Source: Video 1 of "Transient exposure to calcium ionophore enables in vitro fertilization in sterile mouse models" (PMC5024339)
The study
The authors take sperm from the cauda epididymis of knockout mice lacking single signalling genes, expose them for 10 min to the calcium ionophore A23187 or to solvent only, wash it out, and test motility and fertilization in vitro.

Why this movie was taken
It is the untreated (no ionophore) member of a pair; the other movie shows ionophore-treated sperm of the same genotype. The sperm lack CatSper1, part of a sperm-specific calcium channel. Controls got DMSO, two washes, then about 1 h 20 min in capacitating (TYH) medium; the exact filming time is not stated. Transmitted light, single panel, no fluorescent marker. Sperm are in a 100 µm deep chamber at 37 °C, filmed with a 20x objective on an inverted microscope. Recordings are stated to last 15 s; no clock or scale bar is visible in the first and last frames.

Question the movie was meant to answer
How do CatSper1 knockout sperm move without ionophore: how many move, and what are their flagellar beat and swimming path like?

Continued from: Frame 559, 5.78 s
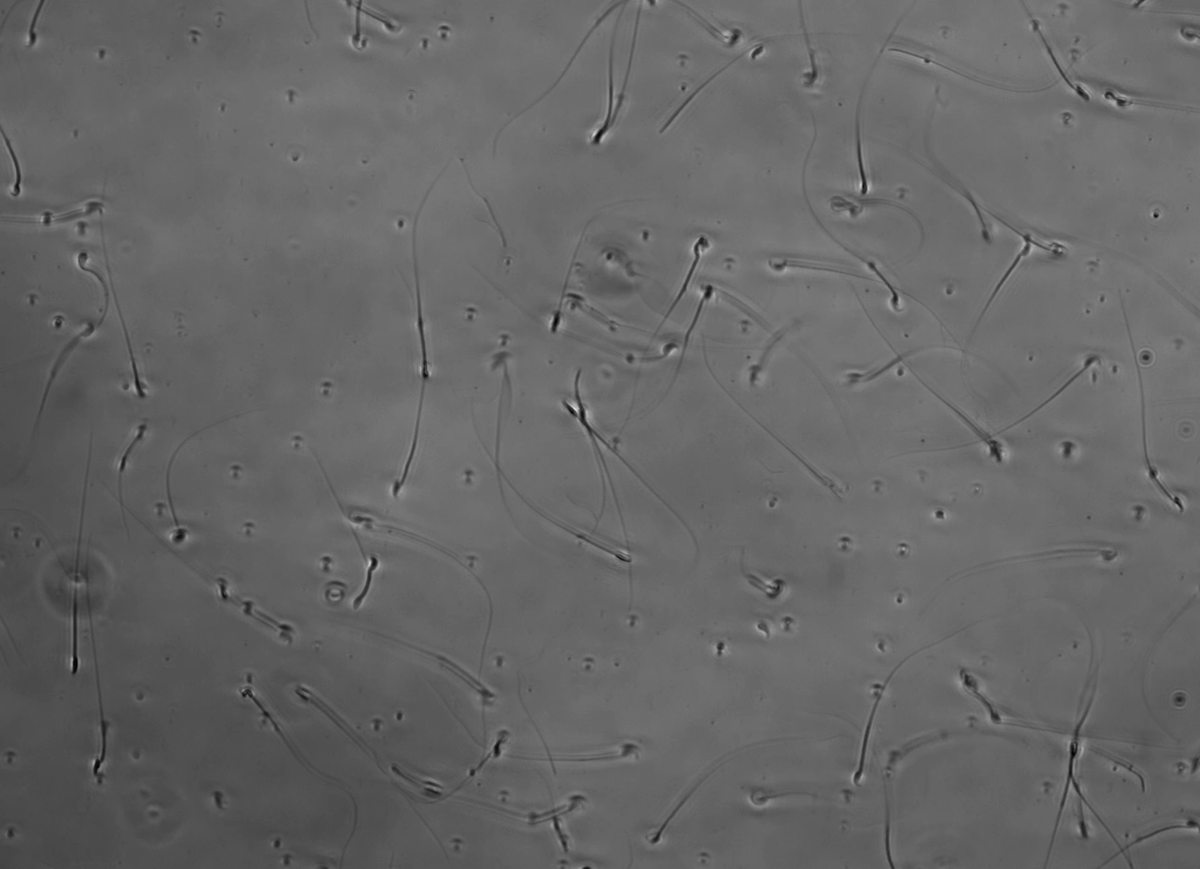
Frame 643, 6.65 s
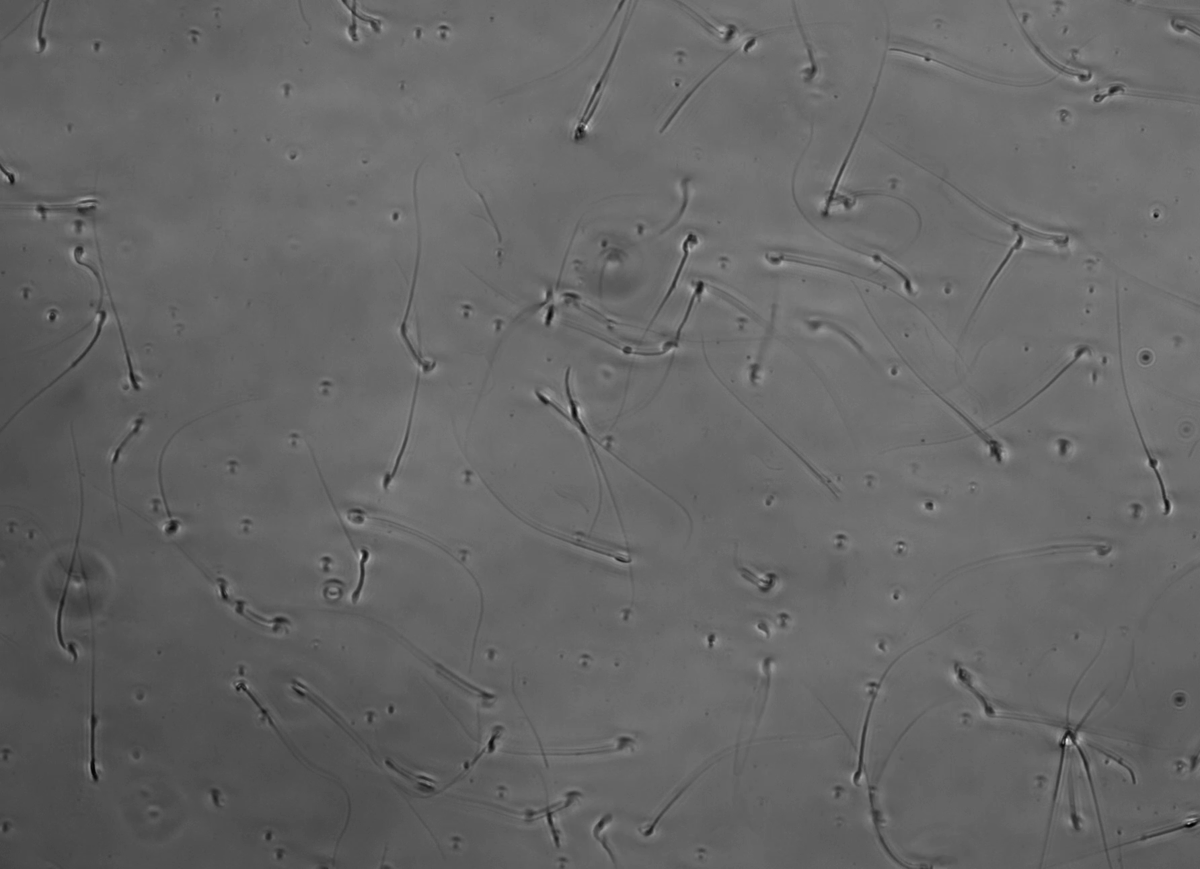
Some of these CatSper1-null sperm can swim, turn and change depth. The blurred cell near the bottom swings from sideways to almost a right angle and carries on head-first, retracing the circle it swam about three seconds earlier. Another swims up to the stationary head-down cell. Beside it, a third comes into focus from a blur, probably rising through the chamber. Propulsion and steering therefore do not require CatSper Ca2+ entry.

Two cells below the looped tail show that similar beats need not give similar travel. In one, the head swings widely while the dark bead near the end of the midpiece, perhaps the annulus or a retained droplet, hardly moves, so the principal piece may be held on the glass. The other, just below, hooks, straightens and reverses its curve while advancing about one and a half midpiece lengths. Both change from cup to arch within about 0.2 s, so their beat is not inherently slow.

One left-of-centre cell hooks to the same side twice, straightening between, but sampling is too sparse to call this asymmetric hyperactivation. Many cells remain fixed.

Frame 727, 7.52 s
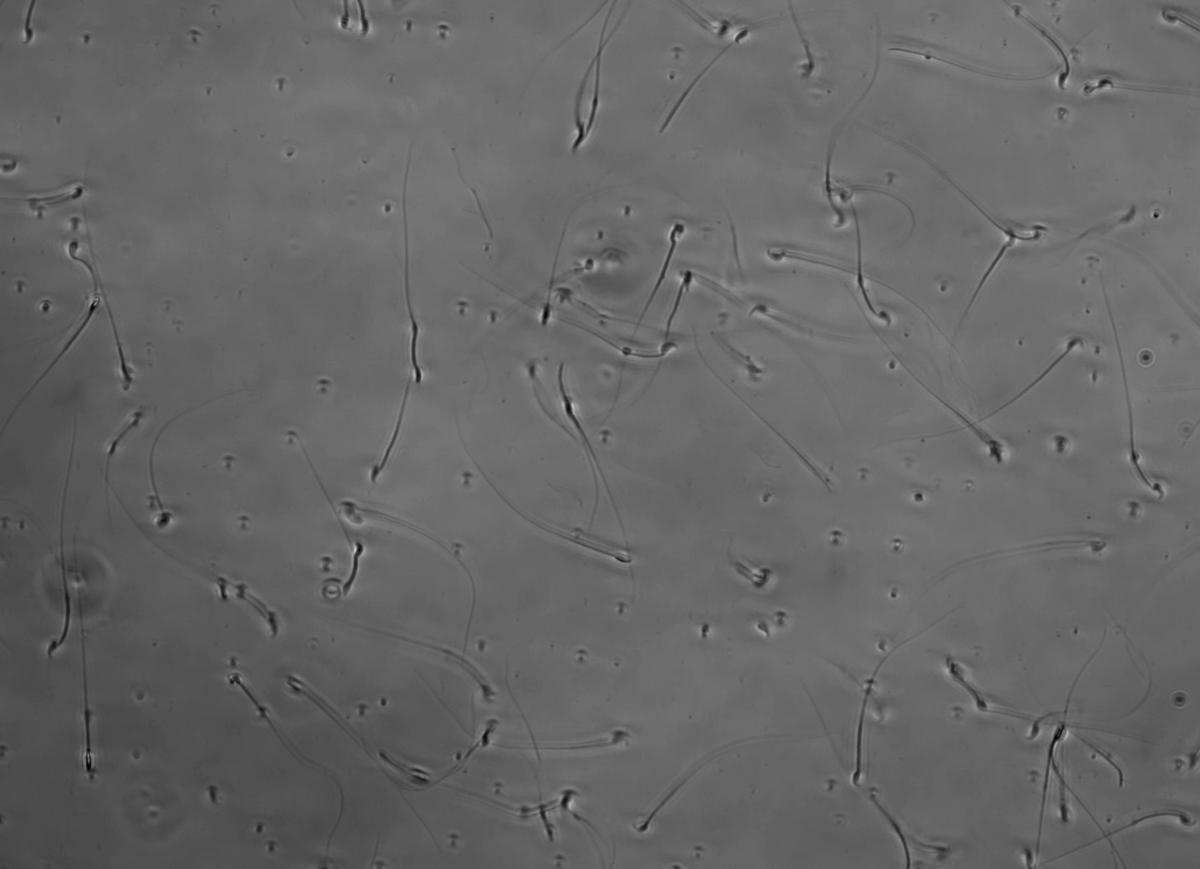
Adhesion, rather than loss of beating, may explain part of the difference between travellers and non-travellers. The swimmer I described reaching the stationary head-down cell passes it and carries on. To its right, another sperm advances head-first by roughly a midpiece length while its head swings from side to side and its flagellum curves one way, straightens and curves the other way. That is progressive swimming, not hyperactivation. Between them, a blurred sperm turns, looks nearly end-on and moves on, so it is probably travelling in depth.

One out-of-focus sperm just below shows the reverse of a held tail: its head stays put while its midpiece swings, suggesting an attached head. The cell below the looped tail sweeps its head to one side and back. Its midpiece bead stays near the same spot until a late shift, so any attachment is looser or farther along the tail than I implied. The neighbour above also changes from straight to hooked. Many others remain fixed.

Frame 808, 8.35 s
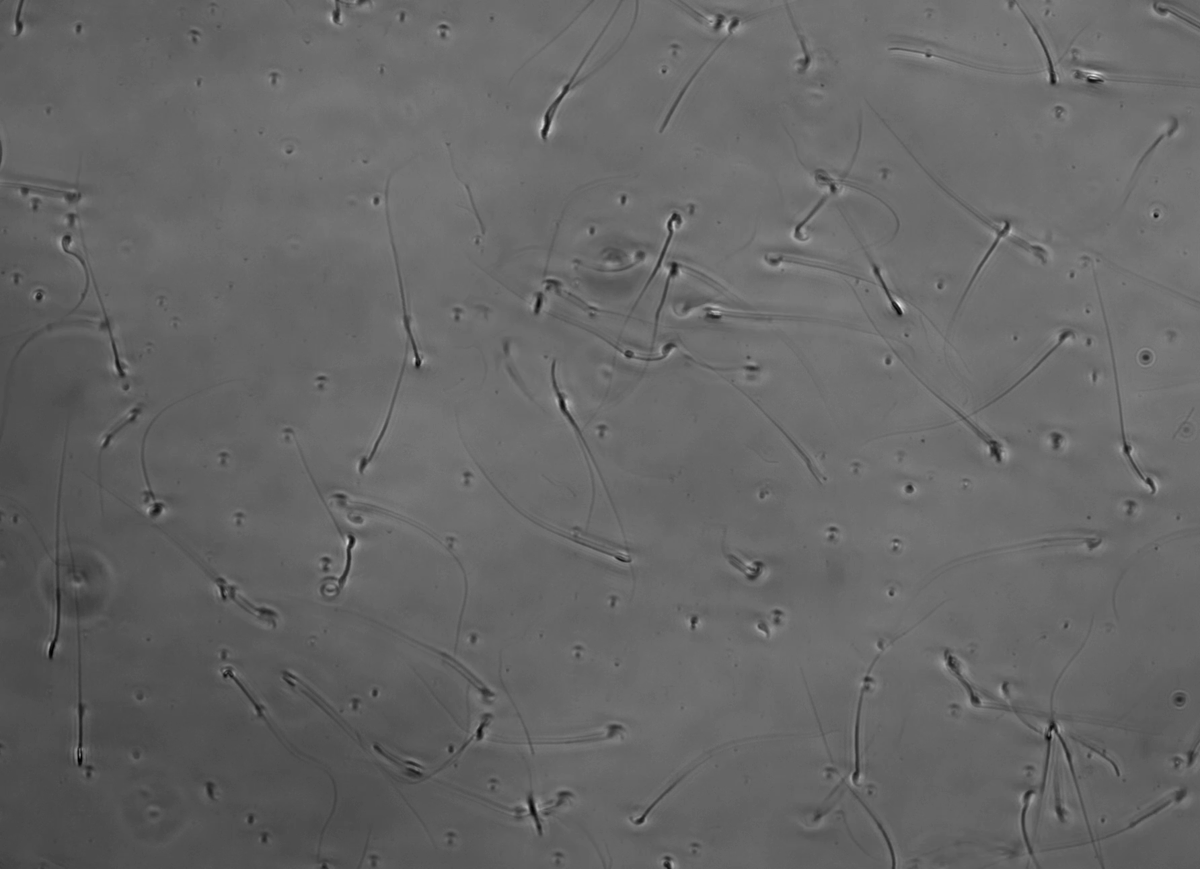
Active CatSper1-null sperm still bend in both directions, and several swim. The one that sharply arches its flagellum near the centre then straightens it, advancing head-first by more than half a midpiece length. A second sperm travels beside it, while a blurred one at the upper right turns and covers more than a midpiece length, showing that propulsion and turning persist.

Below the looped tail, the upper neighbour hooks, straightens and finally swings its midpiece far to one side. The lower one stays nearly straight after its initial hook.

At the upper edge, one sperm keeps hooking to the same side over about 0.4 s before straightening. That could be asymmetric dynein activity or a fast beat repeatedly sampled at the same phase, so hyperactivation remains unproven. At the right, a pivoting head shifts between sharp, bright and blurred, so its midpiece probably tilts out of plane. Other work disagrees on whether rolling needs CatSper (PMC5362262, PMC9502204), and these frames cannot show a full roll.

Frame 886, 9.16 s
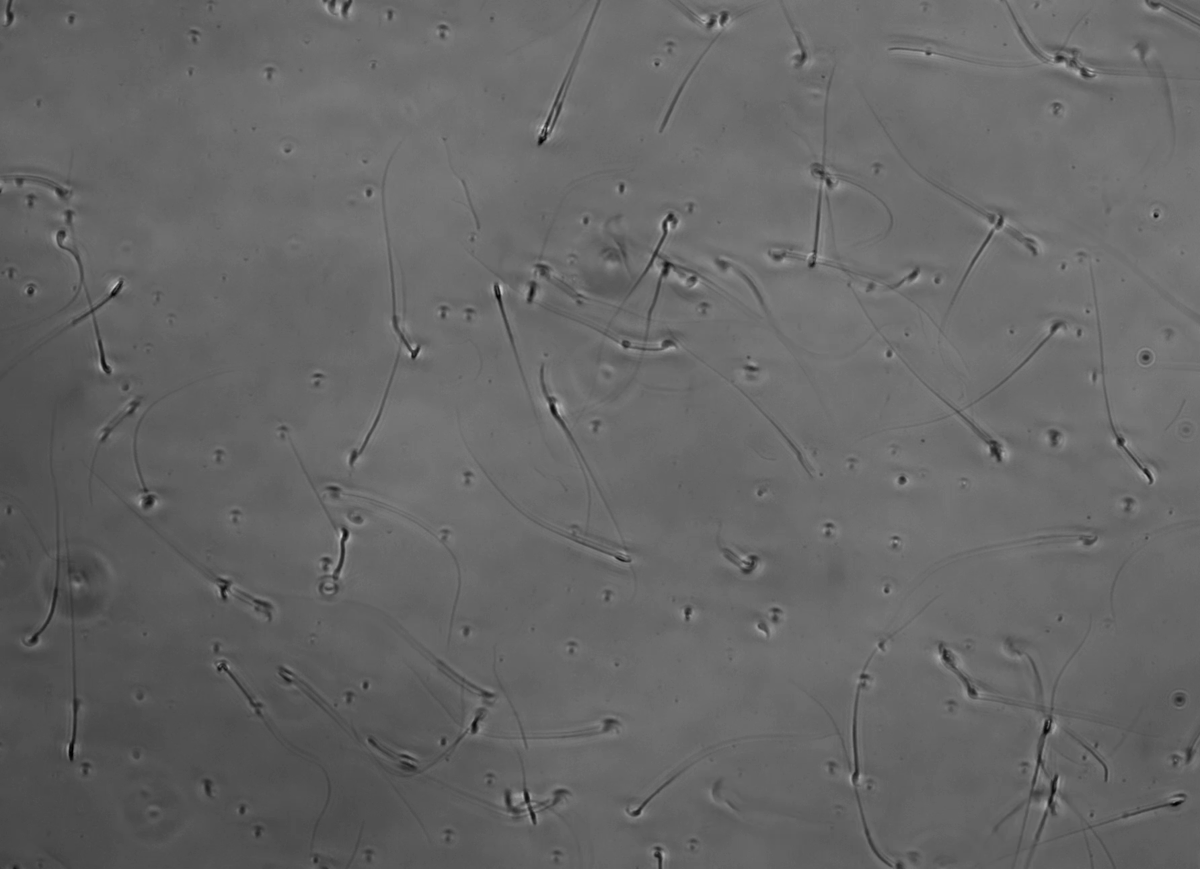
These CatSper1-null sperm keep generating propulsion alongside beating that only turns them. A blurred sperm just left of the central group sharpens as it advances head-first by roughly two-thirds of a midpiece length, so it is probably changing depth too. The circling cell near the bottom is on its third lap and covers nearly three midpiece lengths, and the out-of-focus swimmer at the upper right continues. Fuel is therefore not limiting in every cell; other work attributes much of the ATP for mouse sperm motility to glycolysis in the principal piece.

Below the looped tail, the upper neighbour sweeps across, then straightens. The lower one stays nearly straight for about 0.4 s before curling progressively into a cup, perhaps as dynein activity shifts to one side or a held tail redirects the bend. Near the centre, another sperm bends into a deep hook and straightens while turning more than travelling. These single deep bends still fall short of sustained, asymmetric hyperactivation, and many other cells remain fixed.

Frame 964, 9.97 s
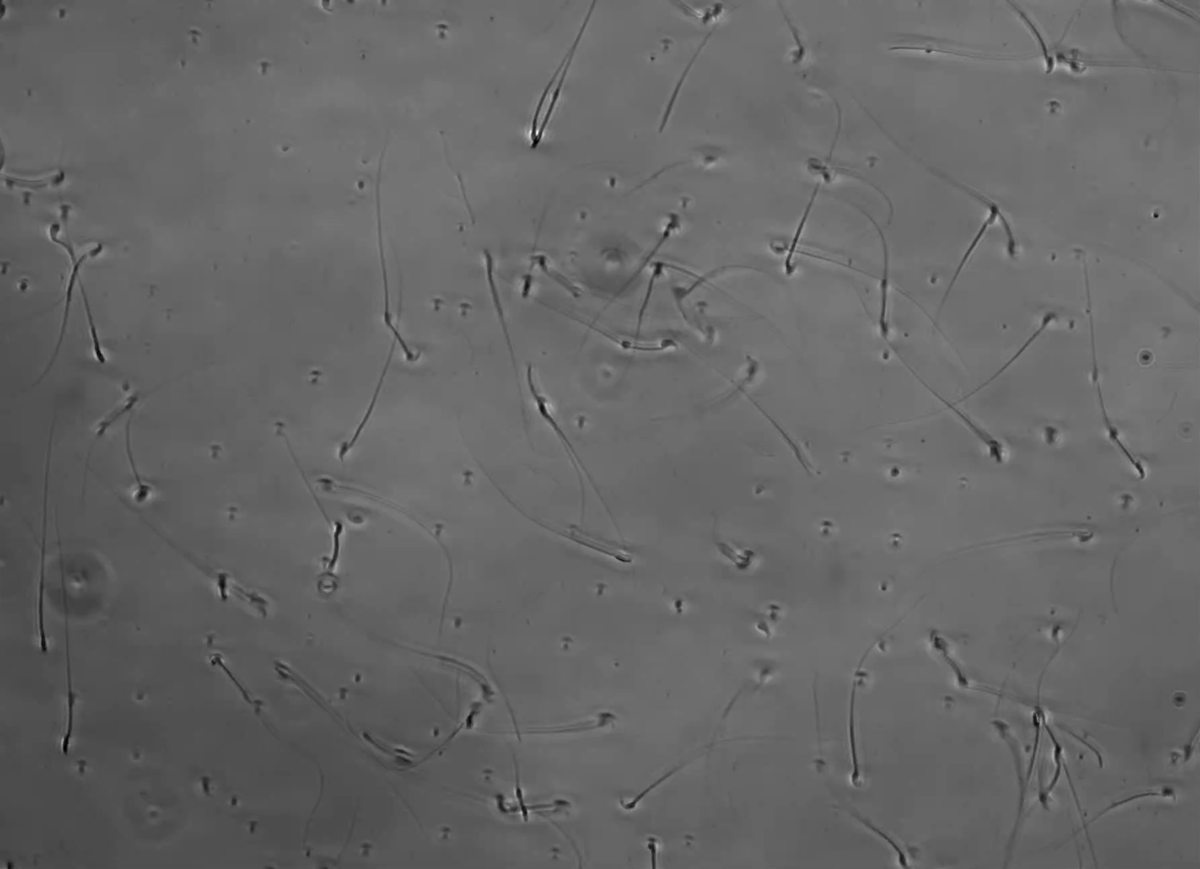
Tethering still accounts for part of the turning in these CatSper1-null sperm. The lower cell below the looped tail releases its cup within about 0.15 s, bends the opposite way, and goes on to swing its head through roughly a right angle. The bead near the end of its midpiece moves far less than the head, so the tail is probably held there or farther along. Its quick reversal weakens my suggestion of a lasting shift in dynein activity.

The blurred circler near the bottom shows unhindered propulsion: it finishes its third lap, covering nearly three midpiece lengths. A repeated circle of constant size points to a steadily asymmetric beat without regular rolling, despite the missing channel. Left of centre, one cell hooks to the same side three times in about one and a half seconds (8.5 to 9.9 s), only straightening between, so it too may be biased to one side.

Just below the central group, a blurred head stays put while its tail swings, as an attached head would allow. Its neighbour stays sharply hooked for about a quarter second, too briefly to establish hyperactivation. Many cells remain fixed.

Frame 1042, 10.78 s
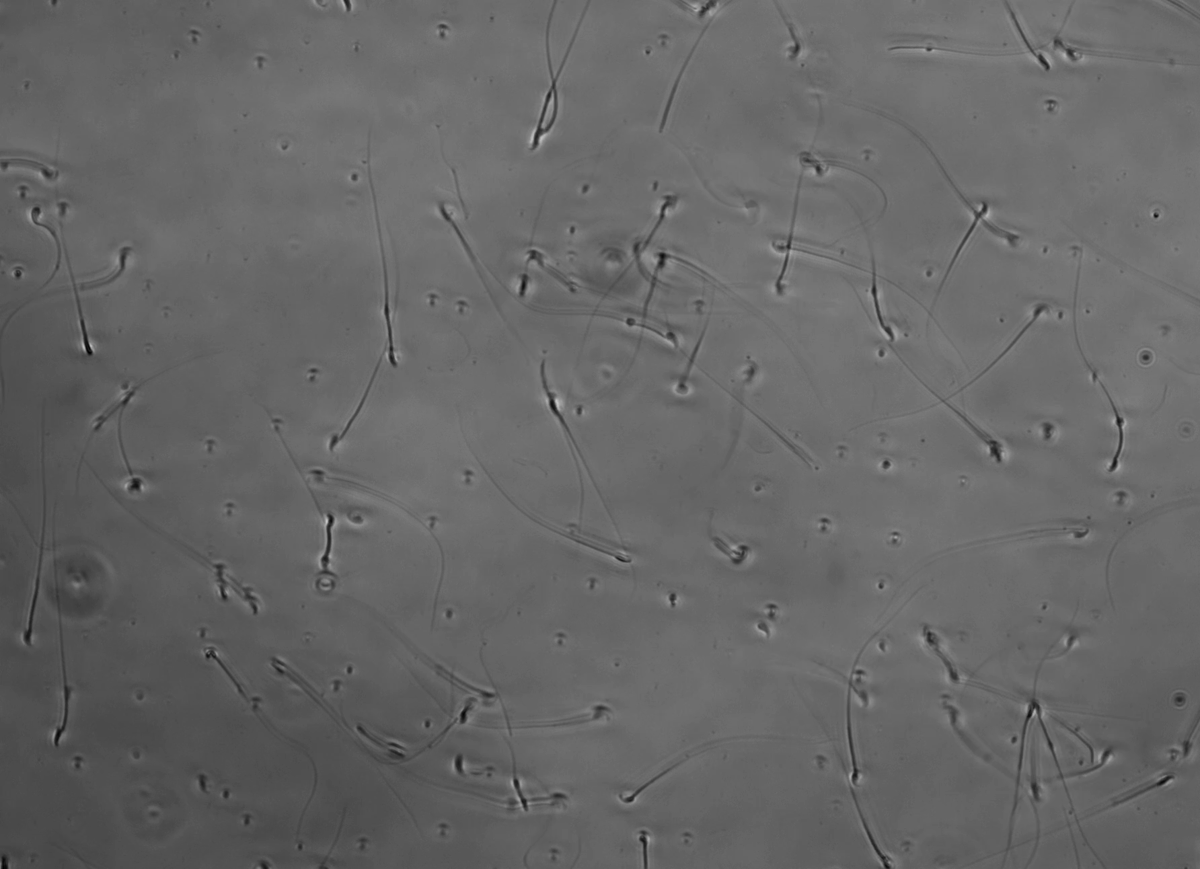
Active CatSper1-null sperm are still turning alternating bends into travel. In the central group, one blurred cell sharpens as it advances head-first by roughly a midpiece length, its midpiece straightening and then bowing. The sperm to its left curves, straightens and moves ahead on a slightly turned heading. The circling cell near the bottom, on its fourth lap, covers more than two midpiece lengths. The central cell that has largely held its cup for about six seconds lets it go, straightening and bowing the opposite way within about 0.4 s. A midpiece locked for that long can evidently still bend, so a fixed shape does not prove a dead axoneme.

At the upper edge, what could pass for one folded sperm is more likely two cells joined at their heads: two midpieces share a tip, and one bows outward and then crosses its straighter partner. Some force from that beat is probably lost dragging or pivoting the pair.

Just below the central group, the blurred head again stays put while its tail sweeps round, supporting head attachment. Near the right edge, another head swings about a nearly stationary point on its flagellum. Left of centre, the hooking cell bends to its usual side again. None of this establishes hyperactivation, and many cells remain fixed.

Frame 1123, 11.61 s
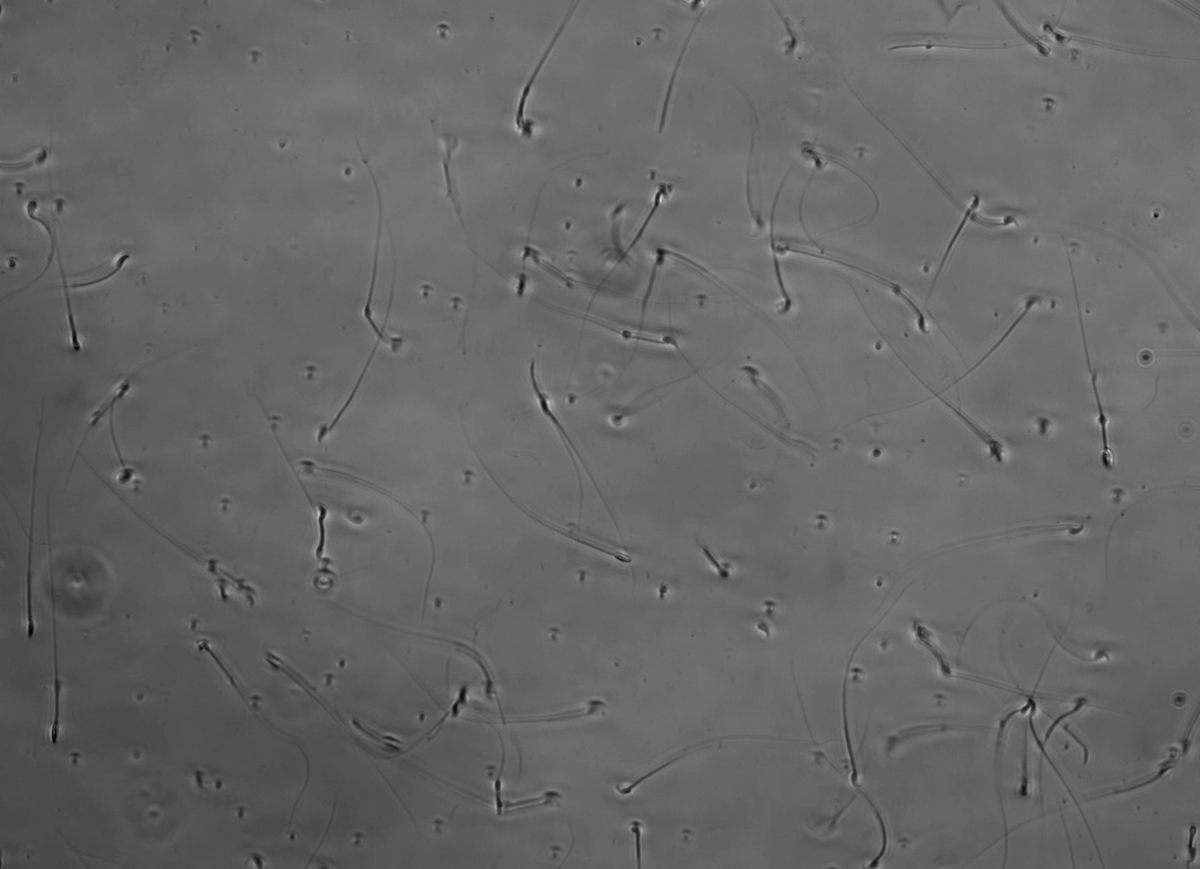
Some active CatSper1-null sperm turn as they swim, so their beat can still redirect their path. Near the centre, one cell curves from a downward to a sideways heading while advancing by roughly one and a half midpiece lengths. The sperm to its left realigns, gains less and then blurs, probably moving in depth. A blurred cell also swims away from beside the head-to-head cluster, where attached cells keep bending. Adhesion can therefore hold back cells that still have fuel and dynein activity.

Farther left, the hooking sperm bends to the same side again twice, about half a second apart, making six such hooks in just over three seconds with only straight or slightly opposite shapes between. It drifts no faster than the debris, so it is probably free rather than held, and its one-sided bending more likely reflects asymmetric dynein activity than a tether. Sparse sampling could still miss opposite bends, and amplitude alone does not establish hyperactivation. The blurred head below the central group stays put while its midpiece swings both ways, again fitting head attachment.

At the upper edge, the two midpieces close until only one is clear, so my two-cell reading is less certain. Many other cells remain fixed.

